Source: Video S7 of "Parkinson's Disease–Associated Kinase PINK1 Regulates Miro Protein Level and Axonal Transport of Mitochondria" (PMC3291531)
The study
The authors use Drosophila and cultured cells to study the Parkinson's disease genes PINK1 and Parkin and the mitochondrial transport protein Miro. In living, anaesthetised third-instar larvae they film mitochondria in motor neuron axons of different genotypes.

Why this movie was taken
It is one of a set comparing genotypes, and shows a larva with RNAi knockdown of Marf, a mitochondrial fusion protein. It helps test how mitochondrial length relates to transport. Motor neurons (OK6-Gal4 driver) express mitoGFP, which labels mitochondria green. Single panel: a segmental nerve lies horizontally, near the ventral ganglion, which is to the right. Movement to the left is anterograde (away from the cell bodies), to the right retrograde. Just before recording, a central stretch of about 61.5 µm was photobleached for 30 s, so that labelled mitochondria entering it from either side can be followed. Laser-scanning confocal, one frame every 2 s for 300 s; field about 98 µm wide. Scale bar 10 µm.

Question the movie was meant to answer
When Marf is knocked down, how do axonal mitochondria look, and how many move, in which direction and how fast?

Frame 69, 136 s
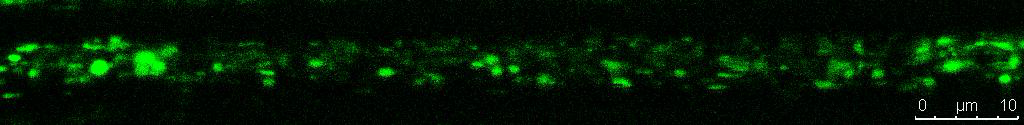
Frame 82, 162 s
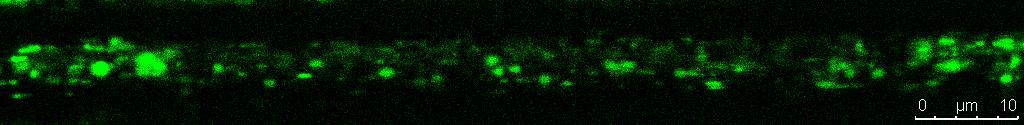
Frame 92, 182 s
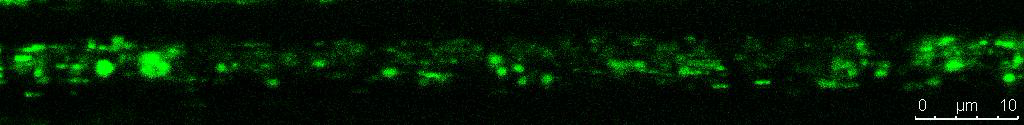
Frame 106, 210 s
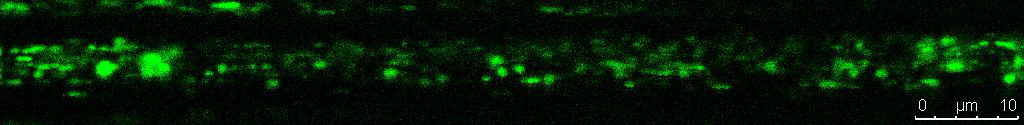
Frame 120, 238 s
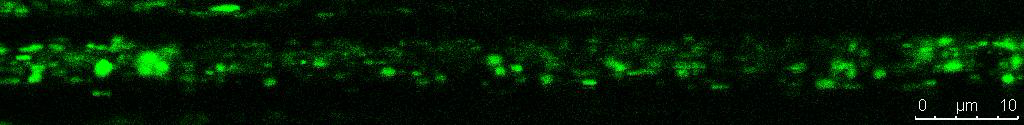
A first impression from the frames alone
A slow, persistent retrograde mitochondrion on an outlying track breaks the 'retrograde is fast' rule. An elongated body (about 1.5-2 µm) appears below the nerve margin by 136 s. It keeps advancing toward the cell bodies: near the field edge at 154-162 s, under the round mass by about 238 s, and past the large mass by 290-300 s. By eye it covers about 15 µm in about 160 s, near 0.1 µm/s, well beyond the roughly 1 µm shared drift of docked bodies. The notes mention only a 2 µm creep near the end and describe retrograde runs as 0.4-0.9 µm/s. A slow retrograde mover means speed is not set by direction alone. Possible causes are fewer active dyneins, drag from kinesin on the same organelle, an axon with few or differently arranged microtubules, or a different cell type such as a separate fine axon.

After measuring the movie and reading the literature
Slow mitochondrion passes as parked speck relocates
One mitochondrion at the edge of a fly larval nerve moves toward the cell body about five times more slowly than its traced neighbours, in stops and starts, and as it passes a small parked speck that speck vanishes and a similar one is left parked about 2 micrometres further along.

What could not be tested comes first: axon identity, motors and microtubules are invisible with one mitoGFP channel, and no full retrograde speed distribution could be measured in these crowded nerves. So cause is untested throughout.

The slow mitochondrion is real (1 body, 1 movie). The kymograph shows one unbroken line, and after drift correction it moves 15.3 µm in 164 s, 0.092 µm/s. A parked speck on the same track stays fixed for 190 s, so the strand is not sliding. Both of the first reader's refutations fail.

It is not a constant slow mover. It enters at about 0.4 µm/s, stalls for some 40 s, runs at 0.25, slows to 0.09 and 0.04, and recovers to 0.20 and 0.13 µm/s. Similar slow spells occur in wild type (1) and Fis1-overexpression (2), and a study of the same nerves reports 0.28 ± 0.16 µm/s for retrograde segments. The source paper plots only a mean of about 0.32 µm/s for Marf-RNAi, and says nothing that this breaks.

Against calling it ordinary: the five other retrograde segments I traced along the lower margin moved at 0.42-0.66 µm/s, with 0-19% of windows slow, against 80% for this body. It is an outlier among 6, chosen by eye. I therefore lower the stop-and-go explanation to about 65%.

The first reader did not note the encounter (1 event). At 194-198 s the mover's front reaches the speck and its speed falls. Once it has passed, the speck's site is empty. At 238-258 s the mover's rear is pinned 2.3 µm further on, then pulls free, leaving a similar speck where none had been. Several results speak against simple carrying. The speck is not pushed at first contact. It is not resolved at 206-238 s. The later speck is dimmer. A trailing dot offers another source. Two other parked bodies stayed put despite crossing traffic, and 0 of 3 other movies gave a convincing repeat. Contact cannot explain all the slowness, since the mover stalled earlier about 4 µm away.

The nearest opened paper, PMC4705540, reports regular fusion and fission between moving and stationary mitochondria in these axons. What is left is one encounter ending with a parked speck at a new site. The kiss-and-run paper was not open to me. Single-axon labelling with a photoconvertible matrix marker would separate carrying from fusion.

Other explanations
1. Relay of several bodies: excluded. <2%.
2. Strand or nerve sliding: excluded; the parked speck on the same track and docked bodies stay fixed. <2%.
3. Drag from contact as the sole cause: about 10%; against it, the stall before contact. As a contributor, about 35%.
4. Fewer active dyneins or opposing kinesin: compatible, not testable here.
5. A different cell type, or an axon with unusual microtubules: about 15-20%. For it: outlying track, and 1 of 6 traced segments slow. Against it: entry at 0.4 µm/s and bursts of 0.25 µm/s show that faster motion is possible there.
6. Marf-specific effect: about 5%; slow spells also occur in wild type and Fis1-OE, but rates were not compared.

For the speck (1 event):
(a) the same speck carried or dragged 2.3 µm and dropped, about 35%. Against: it was not pushed at first contact, is not resolved at 206-238 s, and is about 28% dimmer afterwards (overall dimming of the reference region accounts for part).
(b) it joins the mover, and another fragment, perhaps the trailing dot, is left behind, about 45%.
(c) coincidence of overlapping axons or focus, about 20%.

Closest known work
PMC4705540 (opened), nearest: Drosophila larval segmental nerve, single axons. Retrograde segments 0.28 ± 0.16 µm/s; 27 of 35 fusion/fission events were between stationary and moving mitochondria. Left as new: a single encounter followed through time in which the parked speck ends up at a new site; I saw no such case in the passages read, but its supplementary movies were not available to me.

PMC6579510 (opened): zebrafish axons, fast and slow states in both directions, stationary mitochondria as roadblocks. Differs: slow states about 0.42 µm/s and under 1 s, and the shift to slow near obstacles was absent for retrograde movers; no displacement of the stationary one in the passages read.

PMC3291531 (source, opened): means only.

PMC2771091 (kiss-and-run, cited by PMC4705540): not in the open collection, unchecked.

PMC7186335 (tried by keyword only, no matching passage): dynein-dependent retrograde motility in larval axons.

PMC8216566 (search opening only): model of exchange between stationary and motile pools.

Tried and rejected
Signal balance to separate fusion from carrying: the mover's brightness varies (about 5,200-8,700) by more than the speck's signal (about 1,200). Automated counts of 60-s slow segments: hits include drifting docked bodies and a neighbouring nerve sliding in; not used. One Fis1-OE path that wandered (y 35, x 213-247, net 0.026 µm/s) dropped. Automated search for other relocating specks: it found the known case; the other candidates did not look convincing by eye. Wild-type traces in a check (3 tracks: 0.35, 0.17, 0.42 µm/s) not used as a distribution: contrast was close to or below the time-reversed control in at least two. The time-reversed control was 16-38 against 30-60 for the main-movie traces, so those are better but crowded. Control for passing traffic: two parked bodies at the lower margin (x=270 and 543 px) moved no more than 3 px all movie although traced movers crossed their positions; this speaks against passing traffic generally shifting parked bodies, but sharing of an axon is unknown.

